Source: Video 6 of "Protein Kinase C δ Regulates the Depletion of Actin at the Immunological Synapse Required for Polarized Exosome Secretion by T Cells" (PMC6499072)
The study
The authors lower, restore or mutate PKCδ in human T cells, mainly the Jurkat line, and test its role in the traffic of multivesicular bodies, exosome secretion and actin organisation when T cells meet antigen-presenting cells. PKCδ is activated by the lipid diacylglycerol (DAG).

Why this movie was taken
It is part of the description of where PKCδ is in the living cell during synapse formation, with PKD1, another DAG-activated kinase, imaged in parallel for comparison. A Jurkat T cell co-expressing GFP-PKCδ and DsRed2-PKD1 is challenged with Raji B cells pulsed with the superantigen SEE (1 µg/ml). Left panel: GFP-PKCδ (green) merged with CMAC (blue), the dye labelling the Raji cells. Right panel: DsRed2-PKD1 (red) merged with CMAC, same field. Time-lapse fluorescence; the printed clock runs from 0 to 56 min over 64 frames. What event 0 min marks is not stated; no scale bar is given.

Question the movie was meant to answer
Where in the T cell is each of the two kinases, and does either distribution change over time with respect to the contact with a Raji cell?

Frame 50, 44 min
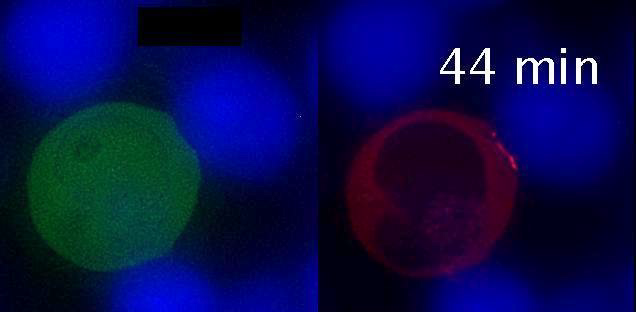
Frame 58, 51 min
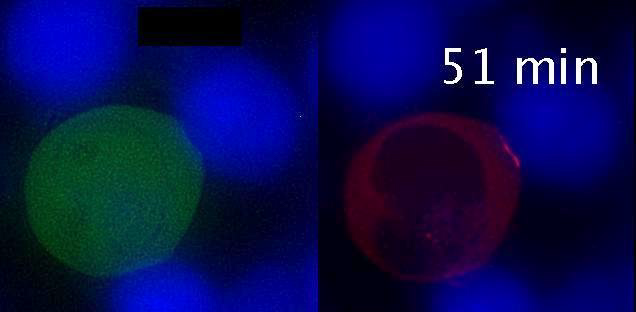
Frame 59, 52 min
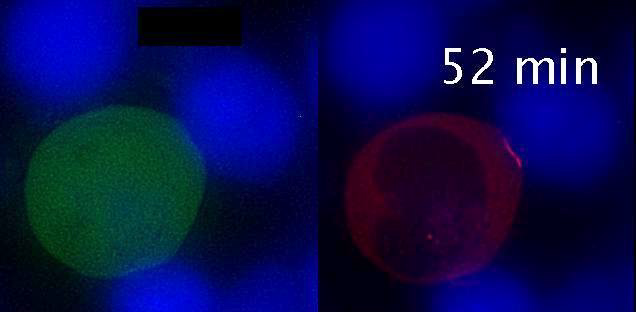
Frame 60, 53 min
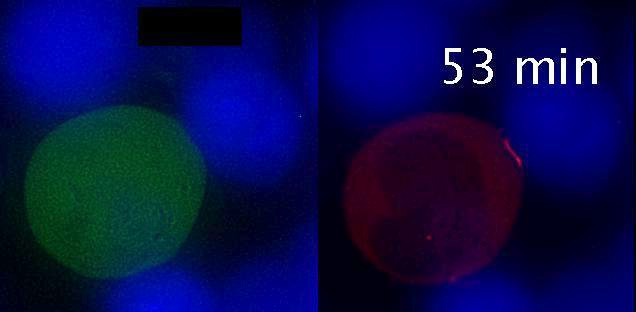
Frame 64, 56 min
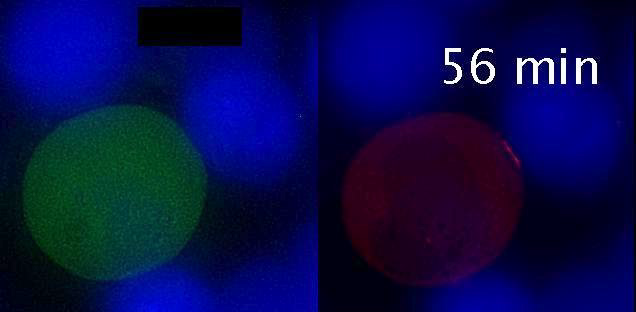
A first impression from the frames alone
The nuclear barrier to PKD1 seems to vanish within a few minutes at the end, after the nucleolus-like area fades. Frames: PKD1 is sharply kept out of the nuclear area up to about 51–52 min. The border blurs at 53 min and the cell looks almost uniform at 54–56 min, with the surrounding cytosol dimmer as the nuclear area fills. The round area avoided by PKCδ fades over 49–53 min and the cell outline becomes rounder and wider. The notes call this a focus shift. Yet the synaptic PKD1 line is still thin at 54 min and a PKD1 punctum is visible, so at least part of the cell stays in focus. Established knowledge: nucleolar disassembly followed by nuclear envelope breakdown and rounding marks mitotic entry, and active PKD1 can enter nuclei in some cells. Inference: mitotic entry during a maintained synapse, envelope rupture, early cell death or regulated PKD1 import are all possible. A focal plane sliding above the nucleus remains at least as likely.

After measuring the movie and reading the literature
Nucleus seems to fill, probably a focus change
In the last three minutes of one movie the dark nucleus of a single T cell partly fills with the red kinase signal, but its dark area narrows, a second nuclear lobe with its nucleolus-like spot stays visible and the neighbouring B cells change too, so a change of focus or cell tilt is more likely than an opened nucleus, though it is not proved.

A PKD1-free nucleus that fills within three minutes would be striking in a T cell still holding its synapse: it could mean mitotic entry, rupture or kinase import. This is one event in one cell, and the tests that would decide it (z-stack, DNA or lamin marker, later frames) cannot be run on the movie. Two direct tests also failed to show a focus shift: cell-edge sharpness does not change and the green images step only slightly at frame 60.

The change in the pixels is real. Red in the core of the large nuclear lobe sits at 25-27 to frame 59 and reaches 36-37 by frames 62-64, while cytosol drops from 57 to 47 and the cell total is about conserved. The wording needs correction. The cell does not become uniform: about half the nuclear contrast remains, 48% in the upper lobe and 63% in the lower. The upper nucleolus-like spot fades from about frame 30, not from 49 min.

Three observations favour a changed optical level. The dark profile of the large lobe narrows from about 105 to 81 px, and its top edge retreats relative to the cell. A simulated leak through a fixed border, even blurred, keeps 98-102 px. I first believed that this retreat preceded the fill; correcting for cell drift shows that it accompanies it. Inward diffusion or nuclear shrinkage could also narrow the profile and was not simulated. Second, of two nucleolus-like spots, the upper vanishes and the lower persists, deeper than all 66 other interior sites tested. Mitotic entry should dissolve both. Third, three of three Raji cells dim and change between their images at frames 53 and 60. These images refresh about every seven frames, so the change cannot be pinned to frame 60, and comparable Raji changes at frames 15-29 came without filling.

Also against my reading: both lobes gain red together, total red is conserved, and GFP cytosol barely falls. Compression smears the timing. Focus shift, cell tilt and nuclear movement cannot be separated.

The paper uses deconvolved widefield images and cites this movie only for synaptic recruitment. Figures 5 and 6 and Suppl. Fig. 5, viewed, do not show this cell. No repeat in four other movies, of which one has PKD1. Early barrier loss after nucleolar change is known in dividing lymphoid cells (PMC8823707). I put an optical change at about 70% and mitotic entry at 14%.

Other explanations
Mitotic entry with loss of the nuclear barrier (about 14%). For: conserved total red, filling in 2-3 min, upper spot lost first, outline widening, both lobes rising. Against: 1 of 2 spots persists; fixed-border leak does not reproduce the narrowing; no visible chromosome-like mass; hof puncta remain. No division seen, the movie ends.
Nuclear rupture or early-death leak (about 9%). For: abrupt fill, a nucleolus could survive. Against: narrowing; no blebbing or shrinkage, whereas GFP-PKCδ cells in Video 3 die with loss of fluorescence.
Regulated PKD1 import (about 3%). For: import is reported in heart cells. Against: fast, no excess over cytosol, and the GFP spot and rim change too.
Compression or bleaching alone (about 4%). For: blocky red panel. Against: core rises in absolute value while cytosol falls, for five frames, and the less compressed green panel also changes.

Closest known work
Nearest opened: PMC8823707 (passages): in DT40 lymphoid cells the nuclear barrier is lost early in prophase, with early nucleolar changes. Same: order of nucleolar change then mixing. Different: synchronised cells with lamin and NLS markers, no synapse, no PKD1. Left as new only if the rival were right: the same process with a synaptic PKD1 line in place, n = 1.
PMC13025926 (passages): PKD2 in G2 Golgi unlinking and mitotic entry. Different: HeLa, no nuclear filling or synapse.
PMC3954838 (passages): live imaging of CD4 T cells dividing on synapse arrays. Different: no kinase or nuclear barrier.
PMC4356135 (not opened; search abstract): PKD1 nuclear import in cardiac hypertrophy. Different cell and process.

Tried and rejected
Inward border movement before the fill (my first claim): withdrawn, it was cell drift. Half-depth area: threshold relative, replaced by steepest-edge width. Claim that the lower spot sharpens: dropped; at 54-58 its depth (-3.0) lies within the range of other sites (most extreme -3.7), so only persistence is kept. Cell-edge sharpness: no change. Green step at frame 60: weak. Late frames resembling the opening plane: not established; lower-left matches 18-25 best (0.84) but the whole lower region matches 54-58 best (0.63). Anticorrelation of the spots over the movie: not significant (rho -0.14, p 0.28). Stage jumps at CMAC frames: none (0.59 against 0.61 px). Video 7 nuclear ratio: unreliable. Simulation of a shrinking nucleus: not run.

